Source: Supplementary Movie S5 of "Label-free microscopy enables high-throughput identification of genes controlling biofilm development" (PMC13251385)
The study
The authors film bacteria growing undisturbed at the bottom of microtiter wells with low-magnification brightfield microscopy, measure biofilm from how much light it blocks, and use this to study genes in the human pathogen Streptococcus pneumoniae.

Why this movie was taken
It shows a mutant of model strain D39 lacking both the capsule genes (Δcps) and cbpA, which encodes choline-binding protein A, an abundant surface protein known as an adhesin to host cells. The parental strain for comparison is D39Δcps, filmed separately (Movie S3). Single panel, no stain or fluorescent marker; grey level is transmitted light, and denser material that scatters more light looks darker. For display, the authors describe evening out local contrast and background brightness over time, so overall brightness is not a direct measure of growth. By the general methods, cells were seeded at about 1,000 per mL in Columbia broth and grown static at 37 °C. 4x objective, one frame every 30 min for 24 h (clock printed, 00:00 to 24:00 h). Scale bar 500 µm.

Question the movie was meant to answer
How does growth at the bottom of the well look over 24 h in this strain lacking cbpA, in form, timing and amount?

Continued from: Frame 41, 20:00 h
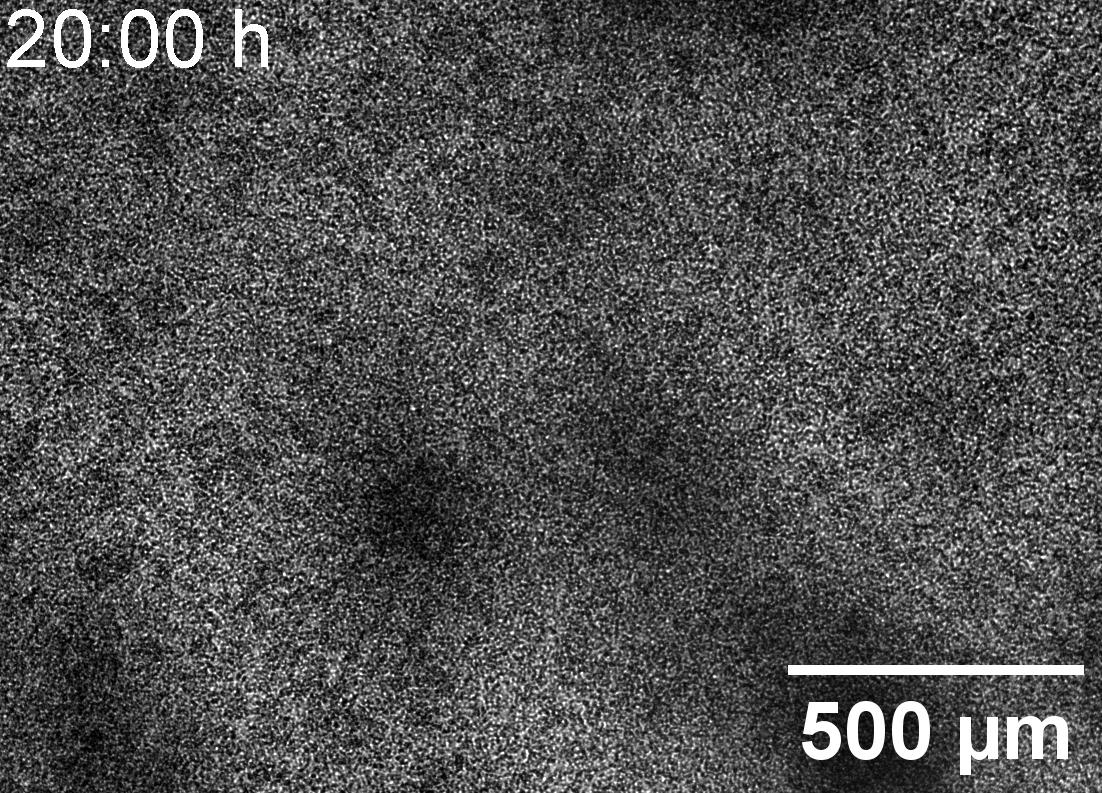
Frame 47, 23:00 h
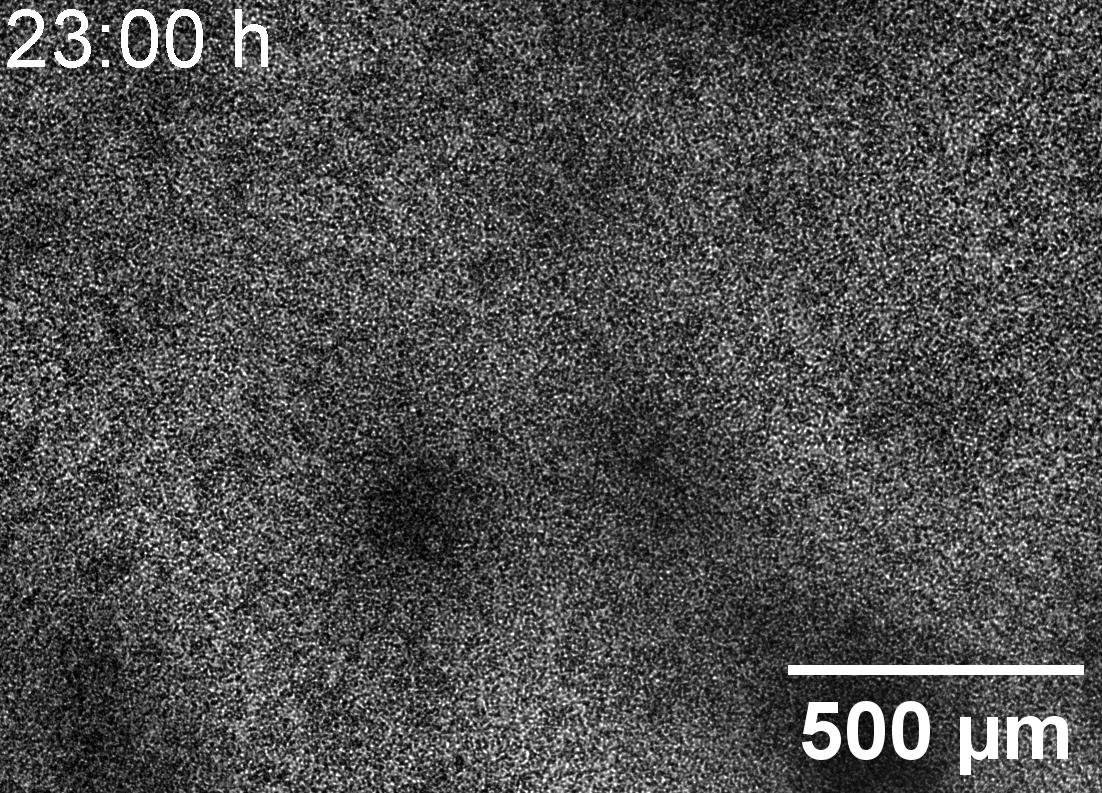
The population again shows no clear change, so the layer has kept its form for about six hours since it stopped visibly rearranging. The clump left of centre, the band to its right and the lower colonies hold their positions, and the clump's core stands out as much as it did at 20:00 h. The fine grain now repeats almost exactly from one half-hour to the next, so it is a real pattern of immobile cells or cell remnants rather than random camera noise, even though individual chains cannot be read in so thick a layer.

No holes, lifting edges or clearing appear, so neither patchy LytA-driven collapse nor mass dispersal has occurred by this time. Extensive lysis that shifted or removed cells should also disturb the fine pattern, so such loss is probably slight. Lysis that leaves remnants in place could still be missed, because these scatter light too and the contrast adjustment hides overall loss.

Without CbpA, the cells therefore formed a layer by about 09:30 h and kept it afterwards. Whether the amount differs from the parent needs the light-blocking measurements, and adhesion would need a washing test.

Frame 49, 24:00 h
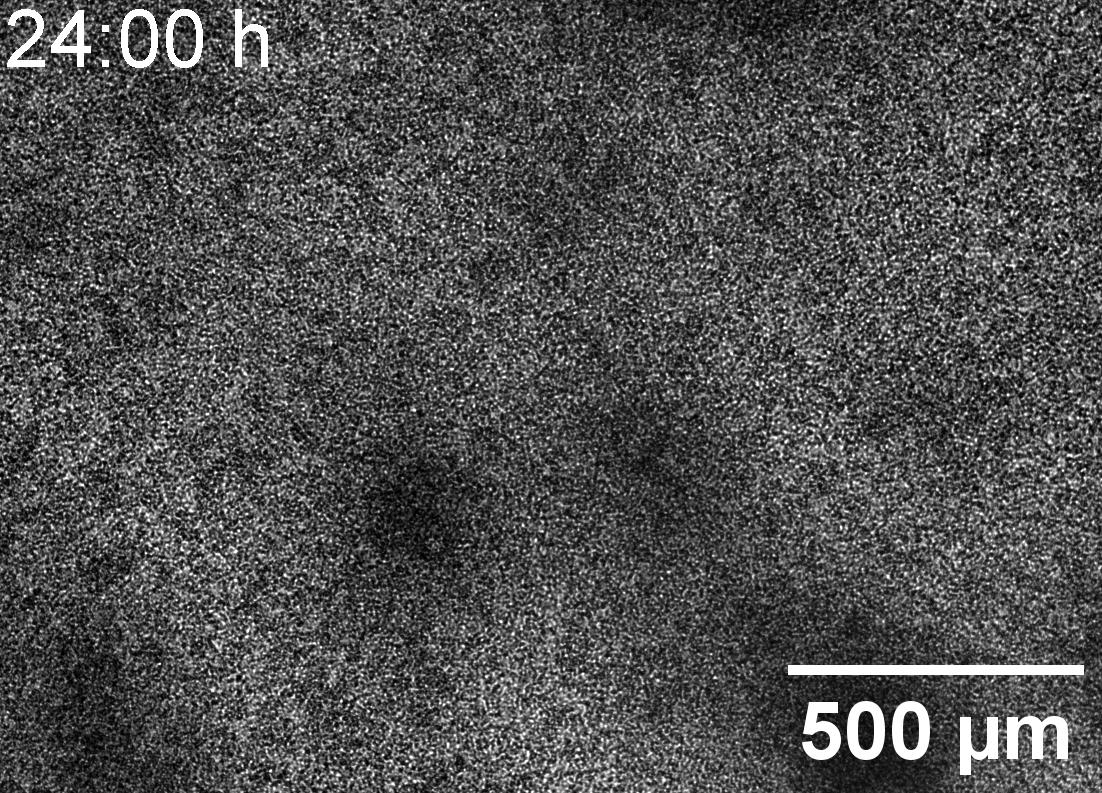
The population shows no clear change in the last hour, so it ends the 24 h as a continuous, probably stationary-phase layer. The clump left of centre, the band to its right and the lower colonies keep their places and contrast. Fine features, such as a small ring in that clump, recur in place, and nearly the whole fine pattern repeats from frame to frame, as expected of immobile cells or remnants packed into the layer.

No holes or lifting edges appear, so patchy LytA-driven collapse or mass detachment is absent to the end, though lysis that leaves remnants in place could be hidden. Cells lacking CbpA thus went from scattered chains to microcolonies, covered the surface by about 09:30 h, and stayed put while undisturbed. CbpA is not essential for that sequence, but its effect on amount or attachment strength is not settled by this movie alone.

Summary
Non-motile pneumococci lacking capsule and CbpA grow where they settle, so the layer's form depends on division, daughter separation, settling and how weakly cells are held. At 00:00 h no growth was recognisable. By 03:00 h founders, some probably already short chains, had formed longer chains that folded into tangles, and by 05:00 h some had given way to shorter pieces, probably as wall hydrolases caught up with division. By 08:00 h microcolonies up to about 250 µm long stood in a sparse lawn of pairs and short chains; the largest fully visible clump had grown about elevenfold in area since 05:00 h. Division, settling and spreading from colonies closed the gaps by about 09:30 h. Until 11:00 h the fine pattern of cells was renewed almost completely every half hour; from 11:30 h it became increasingly fixed. Density differences between cores and gaps shrank until about 16:00 h, probably as nutrient depletion and lactic acid slowed growth. From about 17:00 to 24:00 h the layer hardly changed, with no holes, peeling or patchy clearing. Stationary phase is inferred, and lysis that left remnants in place could be hidden.

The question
The movie answers partly. Form is clear: chains and clusters (03:00 to 05:00 h), microcolonies with a lawn (08:00 h), then a continuous layer with denser centres (09:30 to 11:00 h) that evens out and persists to 24:00 h. Timing is clear for surface coverage, to within about half an hour, but not for the end of growth. Amount is not answered and needs the raw light-blocking measurements. In Movie S3 the parent D39Δcps follows the same sequence at similar times, also with early chains, so CbpA is not required for it without host cells. The parent looks patchier: its colonies spread with no steady preferred direction, lighter gaps remain at 09:30 h and later, and its large-scale contrast falls only about a fifth from 11:00 to 24:00 h, against about half here. Loss of CbpA may therefore loosen colonies, but with one well each and adjusted contrast, replicates are needed. Attachment was not tested.

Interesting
First, early chains folded, then several gave way to shorter pieces (02:00 to 05:00 h). In Movie S6, cells also lacking LytB grew as compact colonies with largely bare plastic between them to 24 h, so LytB-dependent separation probably supplies much of the lawn that closes the gaps here. I am confident of the chains, less so of the cause, because Movie S6 was filmed on another instrument. Higher magnification and a LytB-restored strain would test it.

Second, several colonies spread mainly toward the upper left between 05:30 and 09:00 h, too fast for division alone. Weakly held cells probably drift with convection or tilt. The direction is clear and the cause uncertain, since the parent's well may have had less flow; rotating or levelling the plate, adding tracer beads and using a CbpA-restored strain would separate these.

Third, from 11:30 h the fine pattern became fixed while colony cores kept losing contrast until about 16:00 h. Cells probably stopped shifting as growth slowed while loose cells filled the gaps, or cores lost cells. I am confident of the fixing and less so of the evening-out, because contrast adjustment could contribute. Raw transmitted light, confocal thickness, viability and pH dyes, and a ΔlytA strain would distinguish these.

